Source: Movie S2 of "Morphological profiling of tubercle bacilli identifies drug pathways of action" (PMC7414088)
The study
The authors image bacteria treated with many antibacterials, measure features such as cell shape, nucleoid shape and staining, and ask whether these features can be used to group drugs by the pathway they act on. The main work is on fixed Mycobacterium tuberculosis; live films were made in the related species M. smegmatis.

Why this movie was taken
It is one of three live-cell films, each with a different drug. M. smegmatis (mc2 155) carrying RpoB-EGFP, a C-terminal EGFP fusion to RpoB, grows in nutrient-rich medium in a constant-flow PDMS microfluidic device at 37 °C. Widefield imaging lasts 26 h: 10 h without drug, 6 h with 75 µg/ml rifampicin (a transcription inhibitor), then 10 h without drug. If the 105 frames are evenly spaced, they are about 15 min apart, with drug from about frame 41 to 65. Single panel; the EGFP signal appears cyan on blue, but the colour scale is not explained. No clock or scale bar is visible; the long curved lines are not identified.

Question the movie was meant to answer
What, if anything, happens to cell shape, growth and the RpoB-EGFP signal before, during and after rifampicin?

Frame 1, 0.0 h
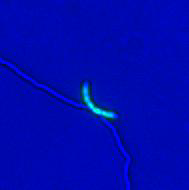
The system is a single *Mycobacterium smegmatis* rod whose RNA polymerase is visible because its β subunit, RpoB, is fused to EGFP. From other work, mycobacteria build new envelope at their poles rather than along their sides, often faster at the old pole, and divide roughly every three hours in rich medium. Growth depends on RNA polymerase transcribing the chromosome to supply ribosomes and enzymes. Because most of the enzyme is bound to DNA, RpoB-EGFP should roughly mark the nucleoid; its signal reports where the polymerase is and how much there is, not how actively it transcribes. Rifampicin binds RpoB itself and blocks RNA chains after the first few nucleotides, so the film asks how growth, shape and polymerase respond when synthesis stops, and whether they recover.

The cell is now in drug-free medium, about 10 h before exposure. RpoB-EGFP runs along most of the bent rod, is strongest from mid-cell into one arm, and fades at both tips, as expected if polymerase follows a nucleoid that stops short of the poles. The uneven signal probably reflects DNA-rich or highly transcribed regions, though widefield blur could contribute. No septum is resolved, so the rod may be one cell or two unseparated sisters, and one frame cannot show growth.

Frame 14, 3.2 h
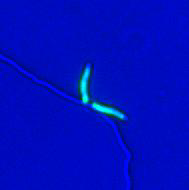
The rod has resolved into two sister cells, both growing before any drug. By about 0.5 h RpoB-EGFP is interrupted at the bend, and the gap then becomes clearer, so the rod at 0 h was probably a late-division cell with its chromosomes already segregated. The sharpening angle suggests the sisters are hinging apart, although the septum and the final wall break are not resolved.

The sisters' combined length rises by roughly half by 3.2 h, with their outer tips advancing while the junction stays put. RpoB-EGFP thins out near those outer poles but reaches almost to the inner ends. This fits known old-pole growth, where new envelope extends beyond the nucleoid, but without wall labelling it does not prove where wall is inserted.

The initially dimmer sister brightens to nearly match the other. Polymerase therefore probably keeps pace with growth, giving a healthy baseline for rifampicin, though display scaling could contribute.

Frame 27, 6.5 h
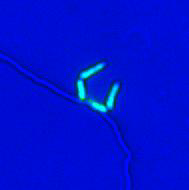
Both sisters complete another division before rifampicin, making four cells. RpoB-EGFP splits into two masses near each cell's middle, by about 4.2 h in one sister and clearly by 5.0 h in the other, so the chromosomes have probably segregated and septation is under way. Wall separation follows, at different speeds. One pair is still straight at 5.5 h and bent by about 55° at 5.8 h, then hinges on to about 95° by 6.5 h. In mycobacteria, such V-snapping reflects fracture of the outer wall on one side of the septum under mechanical stress; the break itself is too fast to see here. The other pair bends step by step, from about 20° at 5.5 h to about 70° at 6.5 h, so its wall probably gave way more slowly, or its snap was small and growth and contact did the rest.

The near-synchrony fits their shared birth. Roughly 4 h between successive RpoB gaps suggests a cycle somewhat slower than the three hours I quoted.

Outer daughters are longer than inner ones, consistent with old-pole-biased growth. RpoB had approached the outer tips by about 5 h, but dim caps are evident again by 6.5 h, probably as poles extend beyond nucleoids.

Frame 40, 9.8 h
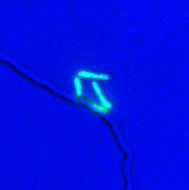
The four cells keep growing in what should still be drug-free medium, but more slowly and unequally than before. The outer daughters lengthen by about 10-20% in 3.3 h, whereas the measurable inner daughter hardly changes. In other mycobacterial work, daughters inheriting the established growing pole elongate faster, while newly made poles lag, which could explain the difference.

No cell shows a new RpoB-EGFP gap, although the earlier 4 h spacing predicted one around 8-9 h, so this cycle is probably longer. This matters as baseline: slow growth here cannot simply be blamed on rifampicin.

Both sister pairs fold gradually, one from roughly 75° to below 30°, unlike the earlier snap. Their walls probably remain hinged on one side while growth and neighbour contact turn them.

RpoB-EGFP now fills most of the formerly dim outer tips, perhaps as nucleoids extend. A focus shift makes the lower inner cell's apparent dimming unreliable.

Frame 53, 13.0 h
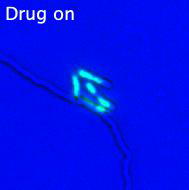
Rifampicin enters at about 10.0-10.2 h, and within roughly 1.5 h RpoB-EGFP pulls into shorter masses while the rods stay intact. In the outer daughter of the well-focused pair, RpoB is still spreading toward the outer pole until about 10.8 h; it then reverses, losing roughly a fifth of its length by 13.0 h and leaving a dim end whose outline remains visible. That rod gains only about 5%, mostly by 11.5 h, so new tip growth alone cannot explain the empty end.

In the other outer daughter, RpoB narrows near the middle by 10.8 h, separates by 11.5 h, then condenses into two short bodies. Its chromosomes were probably replicated and already due to segregate; compaction would widen the gap. No snap follows. The focused inner daughter keeps one mass and hardly lengthens.

Polymerase remains bright and confined rather than filling the cytoplasm, suggesting that it stays with DNA. Blocked transcription probably removes the coupled RNA and protein synthesis that helps spread the nucleoid, though without a DNA stain compaction remains inferred. Slow growth before the drug also limits how much of the near-arrest we can credit to it.

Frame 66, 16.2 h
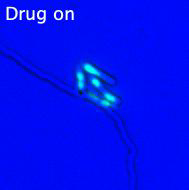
Under continued rifampicin, the cells stay intact and essentially stop growing while RpoB-EGFP keeps contracting at about the same pace as before. In the focused outer daughter, the RpoB region shortens by roughly 30% in 3.2 h, although the rod changes by no more than a few per cent. Its retreat is one-sided: a thin tail toward the outer pole shortens and fades from about 14 h, leaving most polymerase toward the hinge and a long dim end. With the rod length fixed, this empty end reflects internal rearrangement, not tip growth. The steady pace suggests that no floor has yet been reached.

The focused inner daughter's single mass also shortens, by about a fifth, and looks two-lobed in many frames from about 15 h, perhaps as compaction exposes partly segregated chromosomes. The other outer daughter keeps its two bodies without snapping, so division has probably stalled too; its inner sister also shows two bodies by about 15 h, as it comes into better focus.

Polymerase still does not spread through the cytoplasm, which fits retention on DNA. In *E. coli*, rifampicin contracts nucleoids within minutes but expands them by 20-30 min (PMC4488752), so the mechanism remains uncertain. Persistent EGFP shows surviving polymerase protein, not activity or viability.

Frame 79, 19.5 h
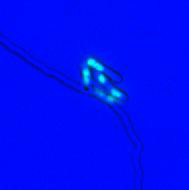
The cells do not visibly resume growth in the first three hours or so after rifampicin washout; the "Drug on" label is gone by 16.5 h. The focused outer daughter's length changes by no more than measurement error, and its outer end remains empty of RpoB-EGFP. No cell snaps apart, and the other outer daughter keeps two bodies at the same spacing.

The steady contraction now stops. In the focused outer daughter, RpoB keeps shortening for about an hour, to half its pre-retreat length at 17.2 h, then lengthens by only about a tenth by 18 h and holds there. Drug removal may have ended the contraction, or the nucleoid may have reached its limit; the timing alone cannot tell. The same mass becomes blunter and looks weakly two-lobed by 19.5 h, without spreading. The inner daughter's lobes become less distinct, which weakens my suggestion that they were partly segregated chromosomes.

Rifampicin binds RNA polymerase tightly but non-covalently, so drug leaving slowly could prolong inhibition. Cells must then rebuild short-lived mRNAs and lost proteins, so lag is plausible; *M. smegmatis* released from another growth-arresting inhibitor also lags before regrowing (PMC13155453). Intact outlines and retained RpoB argue against lysis, but cannot separate dormancy-like lag from death.

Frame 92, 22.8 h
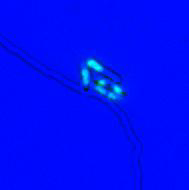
About six hours after rifampicin washout, growth and RpoB-EGFP spreading still have not visibly resumed, but one sister pair abruptly rearranges. From 19.5 to 22.0 h all four cells hold nearly still. Within the next half hour the outer daughter with two RpoB bodies turns by about 20° around its own middle: its far end drops toward its sister while its hinge end moves slightly away, leaving the two rods nearly parallel. The bodies appear roughly 15% closer together, and the new arrangement persists.

A rod does not shorten that fast by growth, so it probably tilted or bent. A turn about the middle rather than the hinge suggests that the old wall contact between the sisters slipped or let go, perhaps pushed by flow. Its two halves look slightly angled, so a late snap at a pre-existing septum is possible, but no separated wall is resolved.

The inner sister's two RpoB bodies become clearer in the same step, probably through tilt or focus rather than new polymerase.

The other pair stays put. Its outer daughter retains the RpoB-poor end, and its weak lobes have merged without lengthening, so they were not the start of segregation. Persistent polymerase still does not demonstrate viability.

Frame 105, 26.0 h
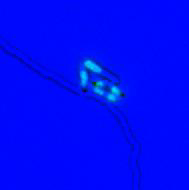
The four cells remain arrested to the end of the film, almost ten hours after rifampicin washout and more than twice the roughly 4 h between divisions seen early on. Rod lengths change by no more than measurement error, no new cell separates, and the focused outer daughter still has its long RpoB-poor end. Its polymerase mass has not re-expanded, so the nucleoid has probably stayed compact.

The rearranged pair holds its new packing. The early divisions were followed by further hinging; none follows here, which favours a passive tilt or slip over a late division.

RpoB-EGFP dims slowly: the focused outer daughter's mass loses about a tenth of its brightness in these three hours, continuing a decline already under way, with a further drop in the last frame. Its area hardly changes, so spreading does not explain this. Bleaching or slow protein loss without replacement could; the film cannot separate them. In other *M. smegmatis* work, most cells under rifampicin likewise lost RpoB fluorescence and kept a fixed length, whereas the minority that grew gained it (PMC6181997). Slow drug release alone now seems a less likely cause of the lag; lasting damage, death or deep dormancy are all possible. Intact outlines exclude obvious lysis, but only longer recovery or a viability marker could separate these outcomes.

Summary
Mycobacteria extend at their poles, and RNA polymerase, marked by RpoB-EGFP, largely sits on the chromosome, so the reporter approximates the nucleoid. Before drug, one late-division rod resolves into two sisters by about 0.5 h. Their combined length grows by roughly half by 3.2 h. RpoB divides again at 4.2-5.0 h; one pair snaps abruptly between 5.5 and 5.8 h, the other bends more gradually, leaving four cells. Growth is already slower and uneven by 9.8 h.

Rifampicin blocks RNA chains soon after they start. Within about 1.5 h of its arrival near 10 h, RpoB draws into shorter masses while rods gain little length. One cell resolves two bodies without snapping apart. Growth has essentially stopped by 16.2 h, but contraction continues steadily until about 17.2 h, an hour after washout. Lost coupled RNA and protein synthesis probably lets the nucleoid compact.

After washout at about 16 h, the cells stay intact and arrested until 26 h while RpoB-EGFP slowly dims. A pair shifts near 22.2 h, probably passively.

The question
The movie answers this partly. Before rifampicin, rods elongate and divide, with RpoB along most of each cell (0.0 and 6.5 h). During exposure, rods keep their outlines, growth nearly stops, and RpoB contracts to about half its peak length in the focused outer daughter, leaving a long RpoB-poor end (13.0 and 16.2 h). Afterward, neither growth nor RpoB spreading visibly recovers in almost ten hours (19.5 and 26.0 h).

The RpoB redistribution is clear and closely follows drug entry. In the study's ethambutol film, RpoB also leaves some poles, but only about six hours after the drug arrives; under moxifloxacin, cells keep elongating and RpoB ends up diffuse. The growth effect is less certain because cells had slowed beforehand, only four related cells are followed, and there is no untreated control. RpoB-EGFP also dims late in both other films, so dimming is not specific to rifampicin. Without a DNA stain or viability marker, nucleoid compaction is inferred and death cannot be separated from prolonged lag.

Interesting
1. In the focused outer daughter, RpoB leaves the old-pole end and gathers toward the newer pole at the hinge (11-17 h). Something may anchor the chromosome there, or the nucleoid may have been asymmetric already. The retreat is clear, but seen in one cell; its cause is a guess. Label DNA, ParB and Wag31 across many cells.

2. The other outer daughter separates two RpoB bodies under rifampicin but does not visibly divide within the film. Segregation already under way may finish while septation stalls. Confidence is moderate for two chromosomes and low for a blocked septum. Image FtsZ, a membrane dye and origins, treating cells at known cycle stages.

3. Contraction stops within about an hour of washout, yet growth stays arrested for almost ten, more than two early cycles. The contraction may have ended because the drug left or because the nucleoid could shrink no further; the arrest could be damage, death or dormancy. Both observations are clear, their meaning open. Vary exposure time, add a viability dye and an inducible reporter, measure residual drug, extend recovery, and include an untreated channel, which would also test the pre-drug slowdown.

